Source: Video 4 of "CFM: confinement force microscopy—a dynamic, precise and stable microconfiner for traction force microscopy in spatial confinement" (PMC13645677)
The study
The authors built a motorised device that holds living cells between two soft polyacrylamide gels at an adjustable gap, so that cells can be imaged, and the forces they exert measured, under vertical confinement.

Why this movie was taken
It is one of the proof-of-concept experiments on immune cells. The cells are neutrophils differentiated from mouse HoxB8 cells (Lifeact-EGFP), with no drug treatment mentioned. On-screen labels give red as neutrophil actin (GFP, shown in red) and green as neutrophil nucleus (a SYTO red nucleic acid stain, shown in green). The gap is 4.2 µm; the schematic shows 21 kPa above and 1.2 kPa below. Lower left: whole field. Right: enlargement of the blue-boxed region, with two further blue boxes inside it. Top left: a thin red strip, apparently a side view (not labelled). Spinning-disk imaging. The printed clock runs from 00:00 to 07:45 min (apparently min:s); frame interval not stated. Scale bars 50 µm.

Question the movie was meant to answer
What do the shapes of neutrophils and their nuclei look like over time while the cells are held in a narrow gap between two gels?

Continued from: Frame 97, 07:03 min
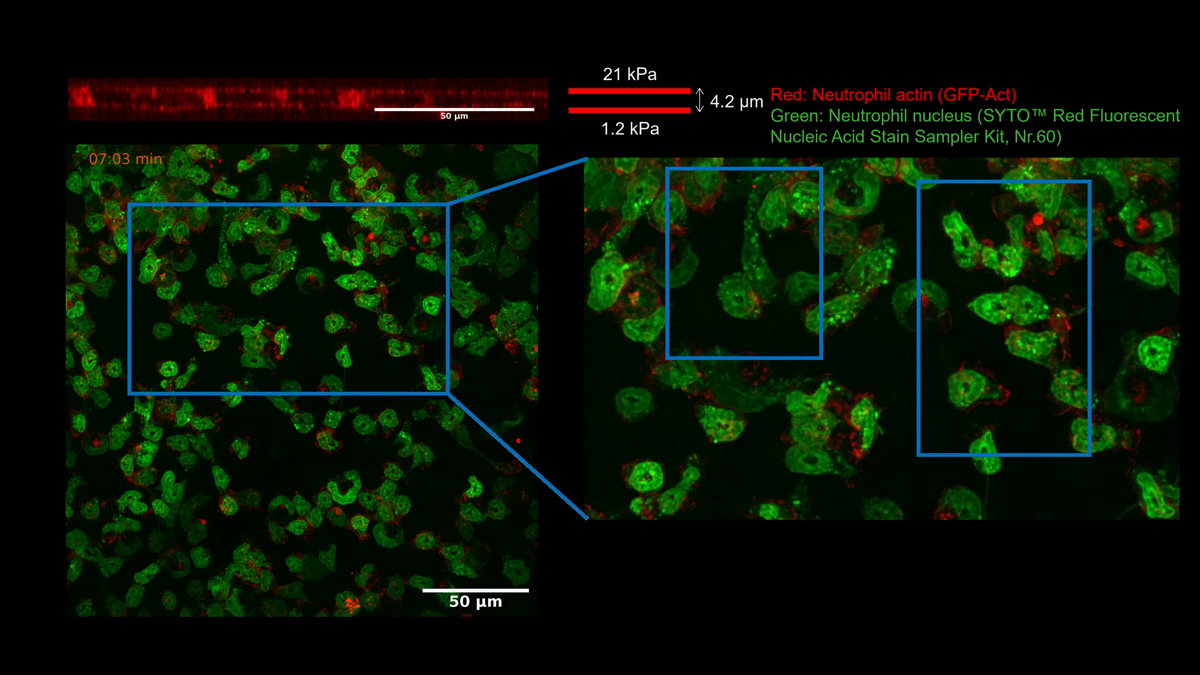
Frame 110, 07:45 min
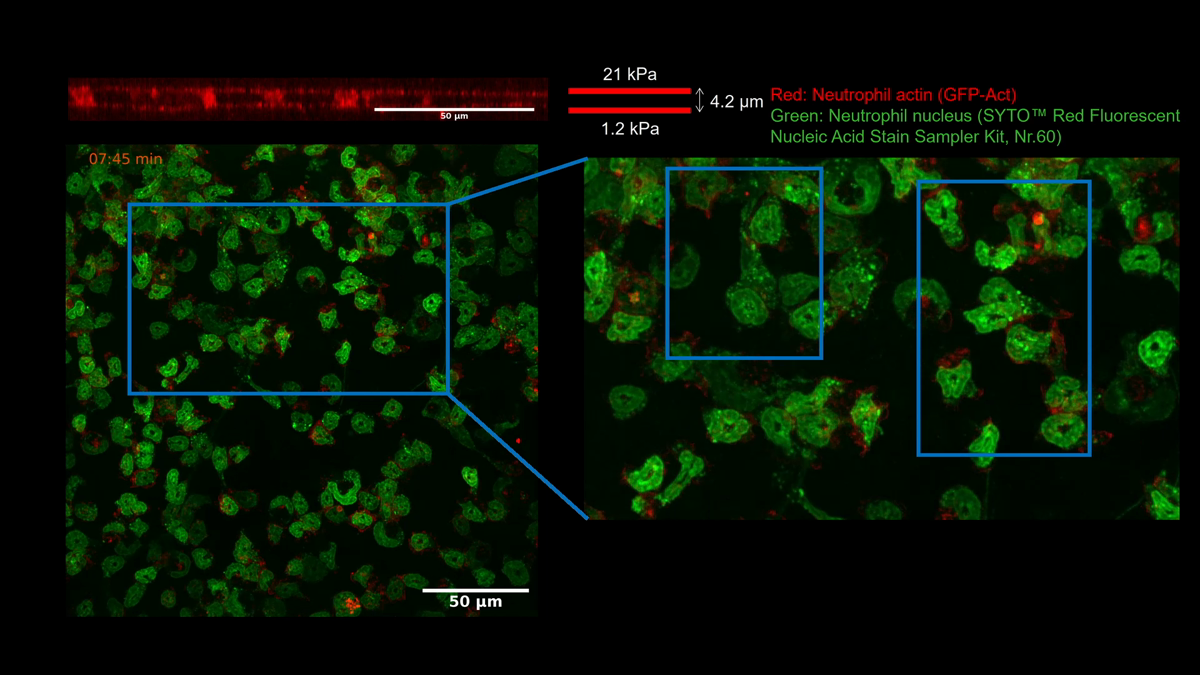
The neutrophils are still repolarising at the end of the recording. The lower ring-nucleus cell breaks off its steady run: by 07:24 its actin tail has shortened to a stub, and by 07:45 a ruffled, Lifeact-rich patch has grown on its upper side. Its nucleus turns angular while moving only about 3 µm. The patch is probably a new front, though no advance follows yet.

In the upper group, the chain of bright nuclei comes apart, and each piece shortens or curls, as expected when tension between touching cells is released. The neutrophil that had come up against the crosswise nucleus now slides alongside it, so the two overlapping nuclei end stacked. The newcomer, dimmer and granular at its rear, draws in its remaining thin tail.

Beside the column, the neutrophil already emerging at 07:03 moves a few micrometres farther out of the upper group; its nucleus is upright and elongated at 07:24 and a somewhat broader oval at 07:45, a weak echo of the stretch-then-relax pattern. The column thins further above while its granular content collects against the isolated cell.

The gel surfaces remain some 10–15% closer in side view than at the start, but nuclear deformation remains largely transient, set more by each cell's activity and neighbours than by this slow change in squeeze.

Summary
Confined neutrophils change shape by extending protrusions, contracting their rears and gripping the gels or one another, and their compliant nuclei follow. At 00:00 the cells are already flattened, with ruffled, spiky Lifeact rims and mostly ring-shaped or folded nuclei. By 01:24 one cell is drawn into a strand about 20 µm long, then retracts by 02:06–02:49 as its nucleus shortens. From 02:49 several cells move about 10 µm in about a minute or less, often with Lifeact concentrated in the tail, probably a contracting uropod. Around 03:52 an isolated cell rounds up and its nucleus relaxes to a ring, then becomes oval again by 04:56. Between 04:13 and 04:34 a nuclear tongue fills a path opened by an actin-rich process. Near 05:59 cells squeeze between neighbours, and a weakly stained column reaches the isolated cell. By 07:45 touching nuclei separate, and one migrating cell has stalled and grown a new ruffled patch. Motility stays uneven: many cells barely travel.

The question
Neutrophils in the nominally 4.2 µm gap are not locked into one flat shape: they alternate between rounded, wedge-shaped, tailed and elongated forms. Their nuclei pass between rings, ovals, crescents and stretched strands, often relaxing within tens of seconds. The clearest frames are 01:24 (stretched), 03:52 (round ring) and 04:13–04:34 (tongue advancing). The movie answers the question clearly for shapes in the plane, but only partly overall. Overlapping cells blur some identities, and SYTO also stains cytoplasm, so late outlines may not all be nuclear. In side view the lines that probably mark the gel surfaces draw slowly closer, by roughly 10–15% over the recording, so the gap may not be perfectly steady. Two nuclei that could be followed alone kept their areas (about 76–82 µm² from 02:28 to 05:38, and 45–51 µm² from 02:49 to 07:45), so this drift did not visibly spread them; nuclear height is not shown. In the paper's companion recording of unconfined neutrophils on a 9 kPa gel, most nuclei are near-round rings that hold their places for over six minutes. That supports a role for confinement, but gel stiffness and nuclear stain differ too, so it is not a clean control.

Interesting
1. Moving cells often carry Lifeact behind the nucleus (02:49, 07:03), which could mean that rear contraction helps drive them. I am moderately sure of the pattern, less of the mechanism, because overlapping cells make front and rear hard to assign. Mouse neutrophils elsewhere need RhoA and myosin to retract the uropod (PMC3808352). Myosin imaging, blebbistatin and simultaneous traction maps would test it here.

2. Lifeact dims smoothly to about a fifth across the field while SYTO spreads through cells and bright SYTO granules appear (compare 00:00 with 05:59 and 07:45). Photobleaching and dye redistribution are likeliest; actin loss or cell stress is possible. I am confident of the change, not its cause. Varying light dose, fixing cells for phalloidin and adding a viability dye would separate these.

3. A cell with a central actin patch barely moves from 00:00 to 07:45 while others migrate. It could bear podosome-like adhesions or be a different maturation state; this is a guess. Vinculin staining, maturation markers and traction measurements would test it.

